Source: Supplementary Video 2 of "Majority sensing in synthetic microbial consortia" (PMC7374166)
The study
The authors engineer pairs of Escherichia coli strains that exchange quorum-sensing molecules, and ask how gene expression in each strain relates to the make-up of the mixed population.

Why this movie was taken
To follow one version of the consortium in a small microfluidic cell trap beside a media flow channel, where strain proportions can drift. The strains were mixed equally before loading and fed fresh LB with xylose, without IPTG or ribose. Each strain makes a signal that represses signal production in the other. One strain carries sfCFP (cyan) and the other sfYFP (yellow); each reporter is switched on by the other strain's signal and its protein is tagged for degradation. Colour therefore shows reporter expression; an uncoloured cell may belong to either strain. Single panel: phase contrast (grey) merged with cyan and yellow fluorescence, 100x objective, one frame every 6 min, printed clock 0 to 630 min. Scale bar 50 µm.

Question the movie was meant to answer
How do the areas occupied by the two strains and their fluorescence change over time, and are the two related?

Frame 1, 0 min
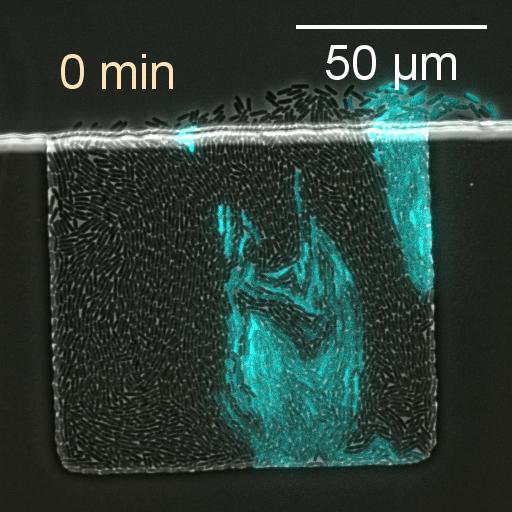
The system is two *E. coli* strains packed into a trap about 100 µm wide, apparently as a single layer, growing on LB from the flow channel. As cells divide, the crowd pushes its surplus out of the open side, where cells spill into the channel, so lineages near the closed end are best placed to persist and strain proportions can drift. Each strain's diffusible signal represses signal production in the other and switches on the other's reporter. This mutual repression should work as a toggle spread across two populations: whichever strain signals more silences its partner and lights it up. Degradation tags, along with dilution by growth, keep the reporters close to current expression. The movie asks whether drifting proportions change which strain wins.

At the start, the toggle already leans one way. Roughly a quarter to a third of the packed area expresses sfCFP, and no sfYFP is evident. The sfCFP strain is therefore probably receiving its partner's signal, with its own signalling repressed, although part of this expression could be left over from the conditions before loading. The unlabelled majority is probably mostly the sfYFP strain, signalling but unlit, though silent sfCFP-strain cells could be included. Sharp borders and single-cell-wide streaks of sfCFP among unlabelled cells suggest that strain identity, inherited along lineages, sets the pattern, rather than a local signal gradient.

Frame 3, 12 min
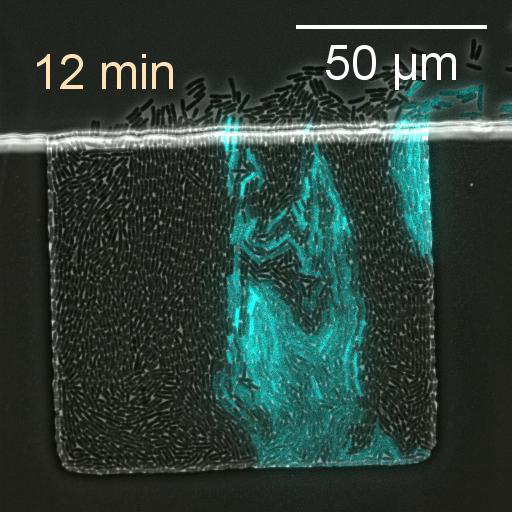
Growth is now driving strain turnover: dividing cells push everything ahead of them toward the channel, and each lineage's fate depends on how close to the closed end it sits. The small sfCFP group at the mouth is gone within the first 6 min. The sfCFP patch along the side wall narrows as its inner tip slides about 10 µm outward, with unlabelled cells filling in behind it. Streaks nearer the mouth travel about 20 µm, while the central patch keeps its base at the closed end and stretches toward the opening. Displacement that increases with distance from the closed end fits growth throughout the trap, with a doubling time of very roughly 30–40 min.

The toggle has not shifted. sfCFP cells stay similarly bright as they move and no sfYFP appears, so the unlabelled majority's signal probably still dominates. Neighbouring bands keep their state while buckling and shearing together, which supports inherited strain identity as the source of the pattern.

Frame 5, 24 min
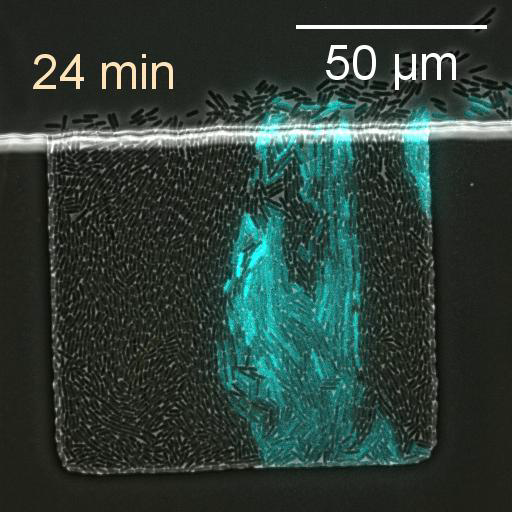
Growth keeps exporting the outer part of the sfCFP population, while the cells that can replace it hold their place at the closed end. The chevron-shaped streaks seen at 12 min ride outward and mostly leave through the mouth. The blunt inner sfCFP lobe advances about 18 µm behind them, and the unlabelled pocket between the two central lobes moves outward too. The side-wall patch, with no sfCFP cells behind it, loses another 10 µm or so and is probably on its way out. The unlabelled majority also pushes sideways near the mouth, shifting the central patch's border there by roughly 8 µm. The patch's base hardly moves, so its lineage still has a foothold.

The toggle state holds: sfCFP persists and no sfYFP is evident. Brightness is uneven, with intense streaks along the lobe's edge and dimmer cells near the closed end. The streaks suggest lineage-to-lineage differences in expression, perhaps in plasmid copy number; the dimmer base might reflect local signal or physiology.

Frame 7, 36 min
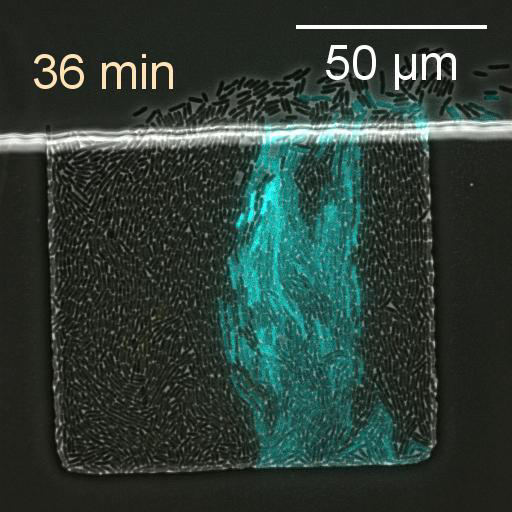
Growth is completing the expulsion of sfCFP lineages that have no rearguard, while the rooted lineage refills the space ahead of it. The side-wall patch is nearly gone, with only a remnant at the mouth, and unlabelled cells have taken its place. The inner sfCFP lobe advances about 20 µm and reaches the mouth, and the unlabelled pocket beside it is carried outward at a similar rate. The central patch therefore keeps roughly its width through turnover rather than by standing still. As at the start, its base runs along the closed end beneath the unlabelled side column almost to the corner, and a wedge of sfCFP cells is now climbing from it. That column is left with a foothold on the side wall just above the corner, which may eventually fail.

The toggle has not switched. The intense streaks stay bright while travelling about 18 µm, still interleaved with unlabelled cells. Against tagged degradation and dilution, this suggests continuing sfCFP synthesis in inherited lineages, with enough partner signal even near the flow. Cells at the closed end, however, now carry nearly a third less sfCFP than at 0 min, so expression is already slackening where the replacements come from. Any sfYFP tinge in the majority is too faint to count as switching.

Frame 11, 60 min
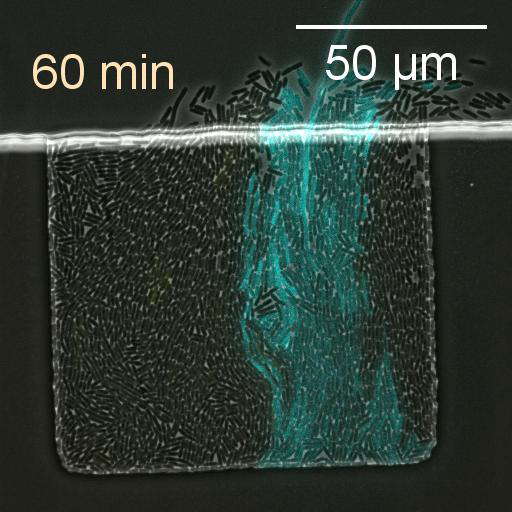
The sfCFP population is being replaced from its own base, and its average expression falls as this happens. The brightest streaks left through the mouth by about 48 min, along with the unlabelled pocket between the lobes and the last side-wall remnant. Dimmer sfCFP cells from deeper in the trap now fill the column. Export of bright lineages is not the whole cause: cells at the closed end, which nothing behind them replaces, have lost more than a third of their sfCFP since the start, while the sfCFP area hardly changes. Synthesis has therefore probably slowed, either because less partner signal arrives or because a higher state from before loading is relaxing.

One sfCFP cell appears to have become a filament, at least about 60 µm long and now trailing into the channel. It has probably kept elongating without dividing, perhaps under stress.

Unlabelled neighbours push the inner border of the sfCFP patch back by roughly 6 µm, while an sfCFP wedge climbs about 13 µm beside the opposite side column, which still holds the wall just above its corner.

I earlier dismissed the sfYFP tinge, but small faint groups now travel outward with the cells, so weak expression in a few lineages is likely. This is not yet a toggle switch.

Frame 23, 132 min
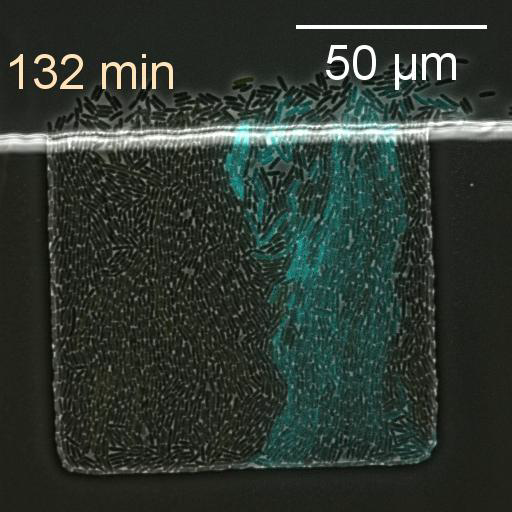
The sfCFP population holds its share of the trap, but the whole column falls to a lower, more even expression. Its base still spans much of the closed end, and about two generations of growth have refilled the space ahead. The unlabelled majority has not shrunk obviously, and cells at the closed end dim along with the rest. The loss therefore probably reflects weaker partner signal or relaxation from the pre-loading state more than export of bright lineages.

The sfCFP wedge climbs to the mouth by about 108 min and joins the column as the unlabelled strip between them is expelled. The opposite side column narrows from roughly 17 to 9 µm. With sfCFP cells still lining the closed end into its corner, it is rooted only on the side wall, so its foothold looks precarious.

At the inner border, mixed cells buckle into the majority, swirl outward and reach the mouth by 132 min. Their sfCFP cells outshine the column, so proximity to signal producers may matter more than I first suggested, though lineage could also explain it. sfYFP stays faint and scattered, strongest near 96 min: no switch.

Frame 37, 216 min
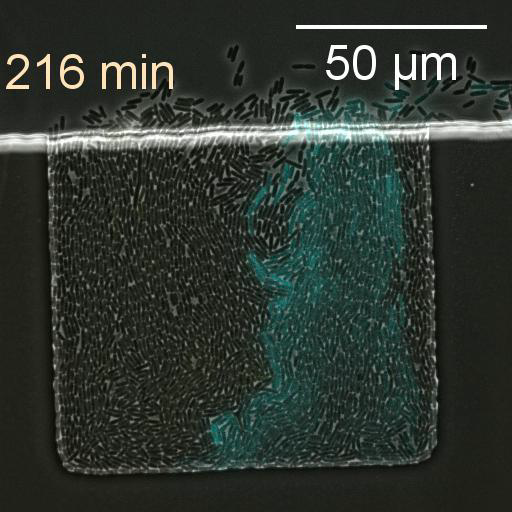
The sfCFP strain is gaining ground where it counts most, along the closed end. Its base creeps about 11 µm under the unlabelled majority, first as a thin toe and by 216 min as a thicker wedge. Cells there seed everything pushed outward, so the column will probably widen. At the mouth the sfCFP zone has narrowed, because the mixed, swirling cells of the inner border were exported. The unlabelled column along the opposite wall survives, so I judged its foothold too pessimistically.

Expression keeps falling in the column's interior, and is dimmest toward the closed end, while brighter cells line both flanks and the toe's tip. Brightness on both faces touching unlabelled cells favours local signal supply: cells surrounded by their own strain may receive less partner signal. Lineage differences could still contribute, since bright cells form streaks.

The faint sfYFP recedes from about 190 min, even as sfCFP weakens. Weaker sfCFP has therefore not become a switch, and the sfCFP strain's own signalling probably stays largely repressed.

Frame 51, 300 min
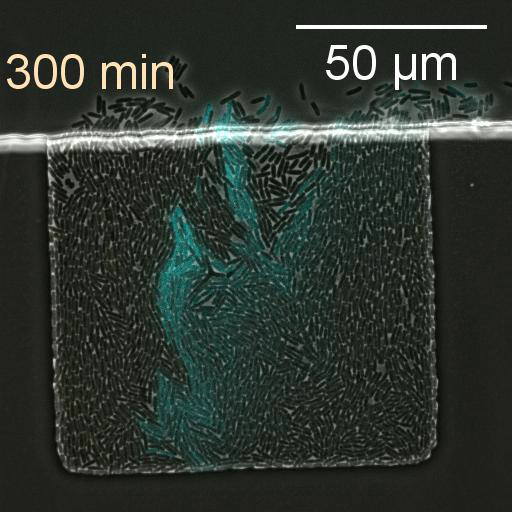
The sfCFP strain is now taking over the closed end, and as it spreads its expression falls. Its toe advances another 19 µm or so beneath the unlabelled majority, giving it probably about four-fifths of that wall. Growth carries the earlier toe some 55 µm outward, faster as it nears the mouth, while new points form behind it. Mixed tongues and pockets of unlabelled cells shear past one another and drain into the channel.

The unlabelled column along the opposite wall thins and is no longer distinguishable after about 260 min, so my doubts about its foothold were right after all. The bright sfCFP flank beside it then fades, while the flank facing the majority stays bright. That supports local signal supply: sfCFP cells far from signal producers go dim, some nearly dark, so unlabelled cells no longer reliably mark the sfYFP strain.

sfYFP remains very faint. The sfCFP strain's signalling may be escaping repression, but its partner does not yet visibly respond.

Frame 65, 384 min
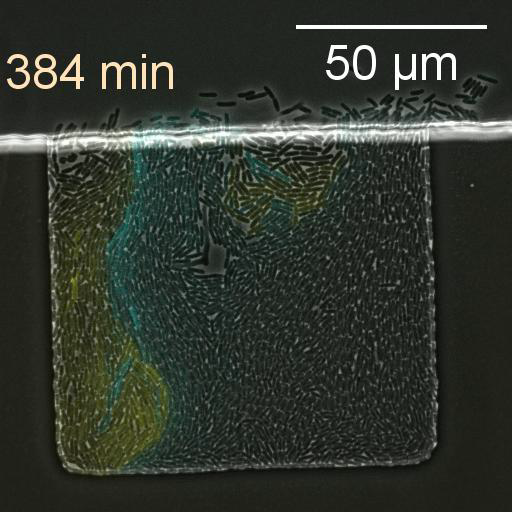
The toggle is now flipping: the sfYFP strain has started responding to its partner's signal. As the sfCFP strain expands to probably about three-quarters of the trap, its collective signal has apparently become strong enough to repress its partner's signalling and switch on sfYFP. Strain shift comes first: the unlabelled side column is already narrowing at 312–330 min, before sfYFP rises clearly from about 342 min and strengthens to 384 min. The pocket near the mouth, enclosed by the sfCFP strain, lights up too, identifying it as the sfYFP strain. In the column, sfYFP is brightest toward the closed end and weaker near the mouth, where flow probably washes signal away.

sfCFP now fades to near darkness across most of its own strain, persisting mainly along the shared border and in a streak enclosed by sfYFP cells. Residual local signal probably maintains it there. The sfYFP strain keeps its corner, where its bulging cells still hold about a fifth of the closed end.

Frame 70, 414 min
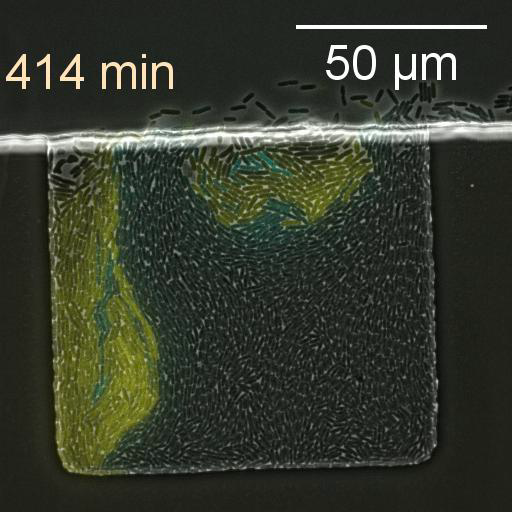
The toggle flip is now consolidating. sfYFP brightens steadily through the sfYFP strain, most strongly in the deep bulge, then spreads outward through the column and into the enclosed pocket. Only cells beside the mouth's corner stay dim, as expected where flow dilutes the signal. Meanwhile sfCFP along the column's border fades. Its brightest stretch is partly exported by about 408 min, but the cells replacing it are dim, suggesting the sfYFP strain now sends little signal. sfCFP persists mainly in the enclosed streak and beneath the pocket, where residual signal is probably most concentrated.

Strain drift continues in the same direction. The sfCFP strain pushes another 8 µm or so under the bulge, leaving its partner roughly a tenth of the closed end, while the bulge and its streak stretch outward. The pocket resists export for now: it widens from about 30 to 48 µm as its cells grow and the gap beside it is pushed out. Without a foothold at the closed end, this gain is probably temporary.

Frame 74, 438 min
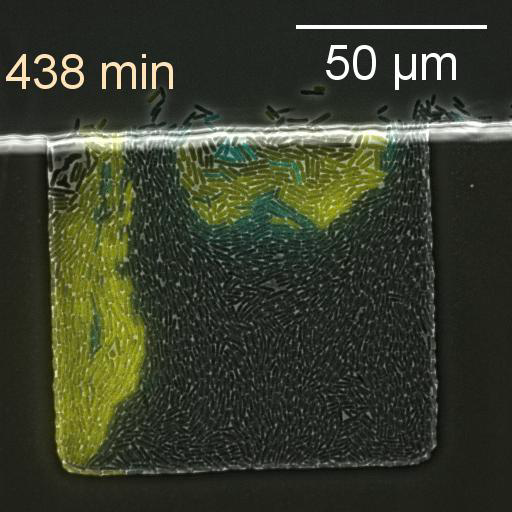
The sfYFP strain now responds strongly along most of its column, while its partner's response collapses beside it. sfYFP rises further from the deep bulge toward the mouth and in the pocket, staying dim only in the loosely packed mouth corner. The sfCFP border facing the column goes almost dark, so the column probably sends little signal. The enclosed sfCFP streak breaks up as its outer part is carried to the mouth; its inner remnant dims and moves about 13 µm outward.

sfCFP stays bright inside and beneath the pocket, even though sfYFP is on there. Flow may dilute the repressing signal enough for pocket cells to keep signalling, so the toggle is probably only partly flipped there.

Drift still favours the sfCFP strain. The bulge rides outward some 13 µm, and its partner's foothold shrinks slightly, to roughly 9 µm of the closed end. The pocket widens again, to about 56 µm, squeezing the strip beside it, but its inner edge hardly moves, so local growth roughly balances export.

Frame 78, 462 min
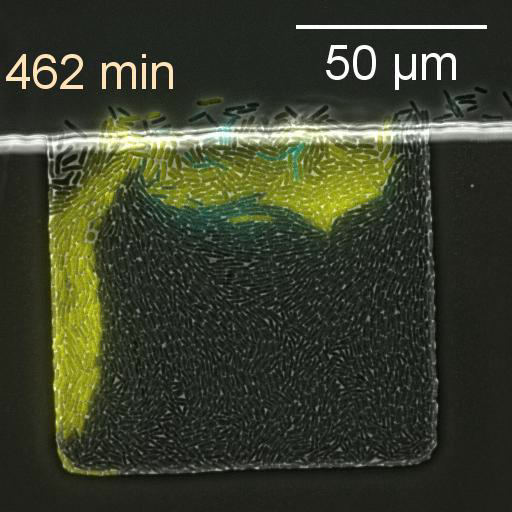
The sfYFP strain loses most of its foothold at the closed end, so its column now lacks the cells that replace what flows out. By about 450 min the sfCFP strain, now mostly dark, has slipped under the column's base into the corner. By 462 min the lowest sfYFP cells of the column sit roughly 8 µm from the closed end. A thin sfYFP rim still lines the corner, running about 15 µm along the closed end and a few micrometres up the wall. It is broken into cell-length segments, so it is most likely a single file of surviving cells wedged against the wall. Growth carries the old bulge outward, with a rounded cell among the sfYFP cells moving about 31 µm, so the column roughly halves in width, from 25 to 13 µm, and its last sfCFP streak is exported.

The toggle flip holds: sfYFP stays bright in the shrinking column, as expected with more signal senders around fewer receivers, and rises in the pocket. The pocket spreads sideways, pinches off the strip beside it and meets the column at the mouth. sfCFP persists beneath it, following its widened edge, so pocket cells probably still send some signal.

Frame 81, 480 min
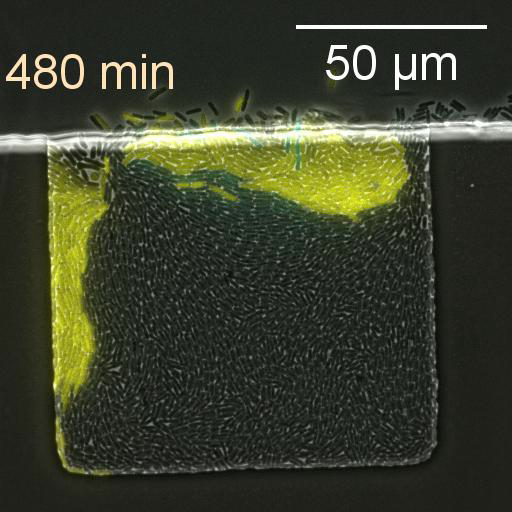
The sfYFP column, cut off from renewal at the closed end, is now being swept outward and squeezed against its wall. Its base rises roughly another 6–9 µm with mostly dark sfCFP-strain cells filling in behind, and its middle thins from about 13 to 9 µm. The file of sfYFP cells in the corner is growing too: its leading end climbs the wall from about 5 to 13 µm above the closed end, behind a short dark gap, while its other end stays on the closed end.

The sfCFP strain's growth also finds a new outlet. I called the strip beside the pocket pinched off, but by 468 min dark cells burst through between pocket and column, reaching the channel before the spout narrows by 480 min. The column's cells turn sideways near the mouth, and a rounded sfYFP cell advances about 14 µm, then stalls, suggesting a crowded exit.

The pocket's inner edge beside the spout retreats outward while its tip slides toward the opposite wall. sfYFP strengthens in both groups, consistent with deepening toggle commitment. sfCFP dims but follows the pocket's border, so some partner signalling probably persists.

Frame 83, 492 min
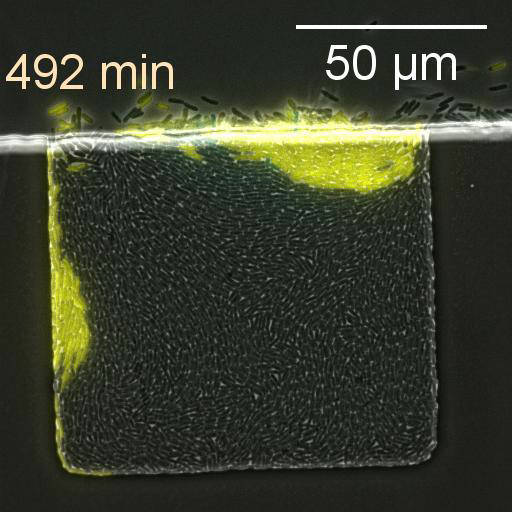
The sfCFP strain now breaks through to the channel on a broad front, and the sfYFP strain loses most of its remaining territory near the mouth. The crowded exit gives way first. By 486 min the upper column has thinned from about 15 µm to a few micrometres, and sfYFP cells appear in the channel just outside that corner. By 492 min dark sfCFP-strain cells fan out there, and the pocket's near end has been carried out, shifting its edge by roughly 27 µm. Its deep edge also moves out about 7 µm, so export now outpaces its growth. The pocket's far end reaches the opposite wall, squeezing the dark strip there. The column's lower bulge moves only about 4 µm, sheltered deeper in the trap.

The survivors shine strongly with sfYFP, as expected when many senders surround few receivers. sfCFP dims to a diffuse band beneath the shrinking pocket, probably because fewer partner cells remain to signal. The toggle thus tracks strain proportion.

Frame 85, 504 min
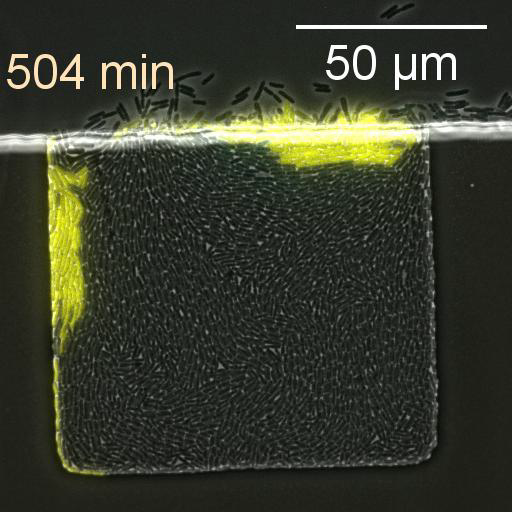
The sfYFP strain is now being carried out of the trap at both remaining sites, because dark sfCFP-strain cells growing behind it push outward. The pocket loses about half its area: its outlying cells leave at the mouth, and its deep edge moves out steadily by about 6 µm, leaving a slab roughly 9 µm deep. I called the column's bulge sheltered, but it now catches up: its base rises about 10 µm while its cells fill the thinned stretch ahead to about 9 µm wide. Near the mouth they splay sideways behind loosely packed dark cells, so the exit probably remains partly blocked. The bulge keeps or slightly enlarges its area, so its own growth probably still offsets loss.

The toggle stays flipped. Both groups hold strong sfYFP, while sfCFP shrinks to a faint patch beside the pocket, consistent with fewer partner cells signalling. The file of sfYFP cells in the corner keeps growing: its leading end climbs from about 19 to 28 µm above the closed end while its other end remains on the closed-end wall. The strain therefore still has a thin living lineage behind a dark gap, although it does not feed the column.

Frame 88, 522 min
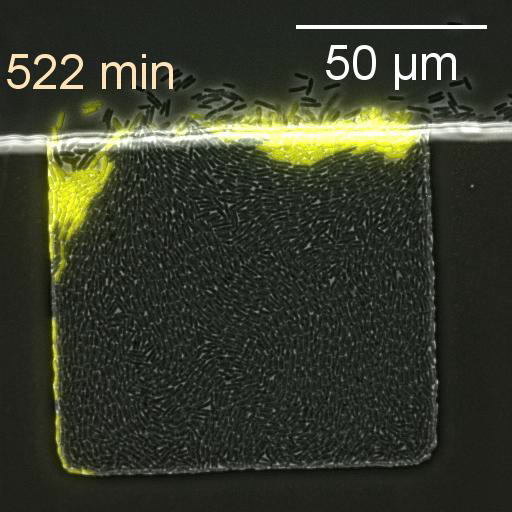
Growth of the mostly dark sfCFP-strain population now expels the sfYFP column faster than its cells can replace themselves. The column's tail rises about 18 µm while its front stays roughly 8 µm inside the mouth, so the cells pile up: the front flares from about 9 to 17 µm, with some cells turned sideways at 516 min, while the rear tapers. Loosely packed dark cells still obstruct the exit; sfYFP cells escape along the wall and through an oblique stream on the inner side, and appear in the channel outside. The column loses about a fifth to a quarter of its area, so growth no longer offsets export. The pocket shrinks somewhat more slowly, dented about 4 µm along its deep edge.

sfYFP stays strong in the survivors, while sfCFP beside the pocket is barely detectable, consistent with little partner signal remaining.

The file of sfYFP cells from the corner keeps lengthening along the wall: its leading end now lies about 10 µm farther out, with a dark gap still separating it from the column. Dark cells also begin to interrupt the file itself, as expected if both strains are dividing against the wall.

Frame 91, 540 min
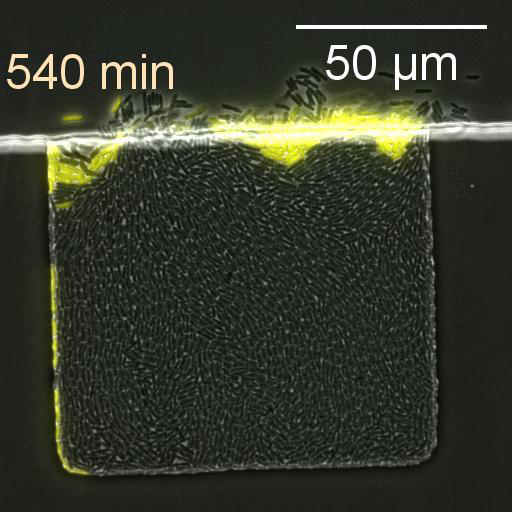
The sfCFP strain's growth is breaking up both sfYFP groups near the mouth. In the column, dark cells cut into the tail by 534 min, isolating a few sfYFP cells. The main body's rear advances about 15 µm, and its cells turn sideways against loose dark cells still crowding the exit, losing roughly half their area. In the pocket, dark cells bulge outward at two-thirds of its length, nearly reaching the channel and leaving two lobes. The deeper lobe's tip hardly moves, so outflow is uneven.

sfYFP stays strong and sfCFP is no longer evident, as expected when few partner cells remain to signal and many senders drive the survivors.

The wall-hugging file keeps growing: its leading end climbs steadily by about 14 µm, while its other end still reaches round the corner onto the closed end, a lengthening that would fit a doubling time near 40 min. Its growing cells keep a thin sfYFP lineage at the closed end, so the strain could still be renewed from there, but the closed-end part of the file is short.

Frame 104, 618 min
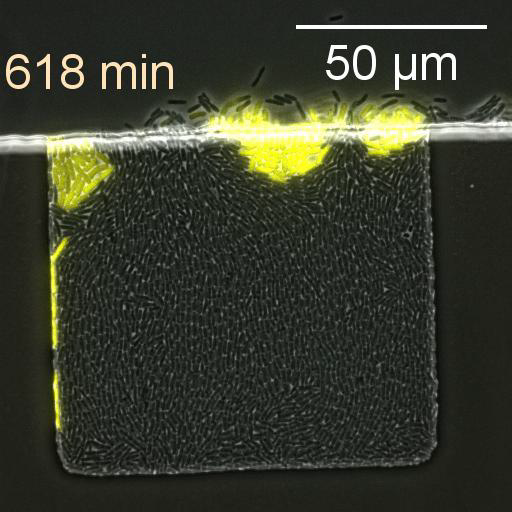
The sfYFP strain holds on at the mouth even as it finally loses the closed end. Growth pushes the wall-hugging file outward, and from 552 min its leading cells peel inward and tilt off the wall, with several reaching the corner group. These arrivals, plus local division, probably explain why that group stops shrinking and becomes larger and more compact, about 17 µm wide by 618 min. The bigger pocket lobe also deepens by roughly 4 µm, so its growth now outpaces export, while dark cells reach the channel between the two lobes.

The file's base slides round the corner and leaves it after about 580 min, lying some 11 µm along the wall by 618 min, so lasting renewal from the closed end now looks unlikely.

The toggle stays flipped. sfYFP remains on and sfCFP is not evident in the dominant, dark sfCFP strain. Arriving wall cells outshine the corner group, consistent with flow diluting signal there, although the pocket stays bright and may be better supplied.

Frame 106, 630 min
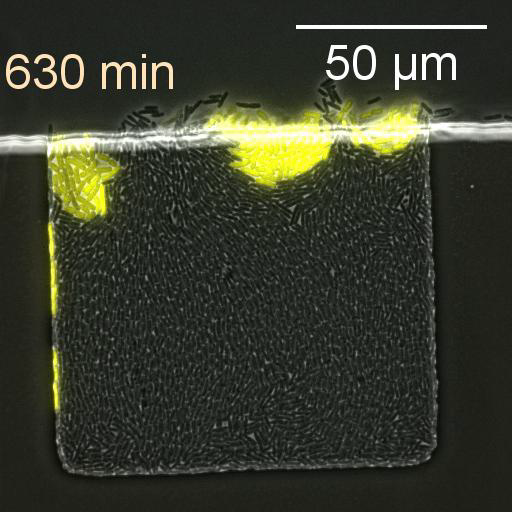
The sfYFP strain, having lost the closed end, now lives on only as remnants near the mouth, and the wall file is still feeding one of them. The tilted leading cell breaks from the file by 624 min and probably becomes the bright cell at the corner group's inner flank by 630 min, directly supporting the recruitment I proposed. That group deepens by about 2 µm. Growth carries the file outward, its base by about 5 µm and its upper segment by 9–10 µm, widening the gap as dark cells divide between them. With no cells left behind it, this supply will probably run out. The larger pocket lobe expands slightly, while dark cells slip between the smaller lobe and its wall.

The sfCFP strain probably fills over 90% of the trap, without visible sfCFP, while every visible sfYFP group stays lit. Across the movie, strain drift came before the toggle flip, and the minority strain's reporter ended up on. In this one trap, proportion and expression are clearly related, probably through collective signal dose, with local supply and flow shaping the details.

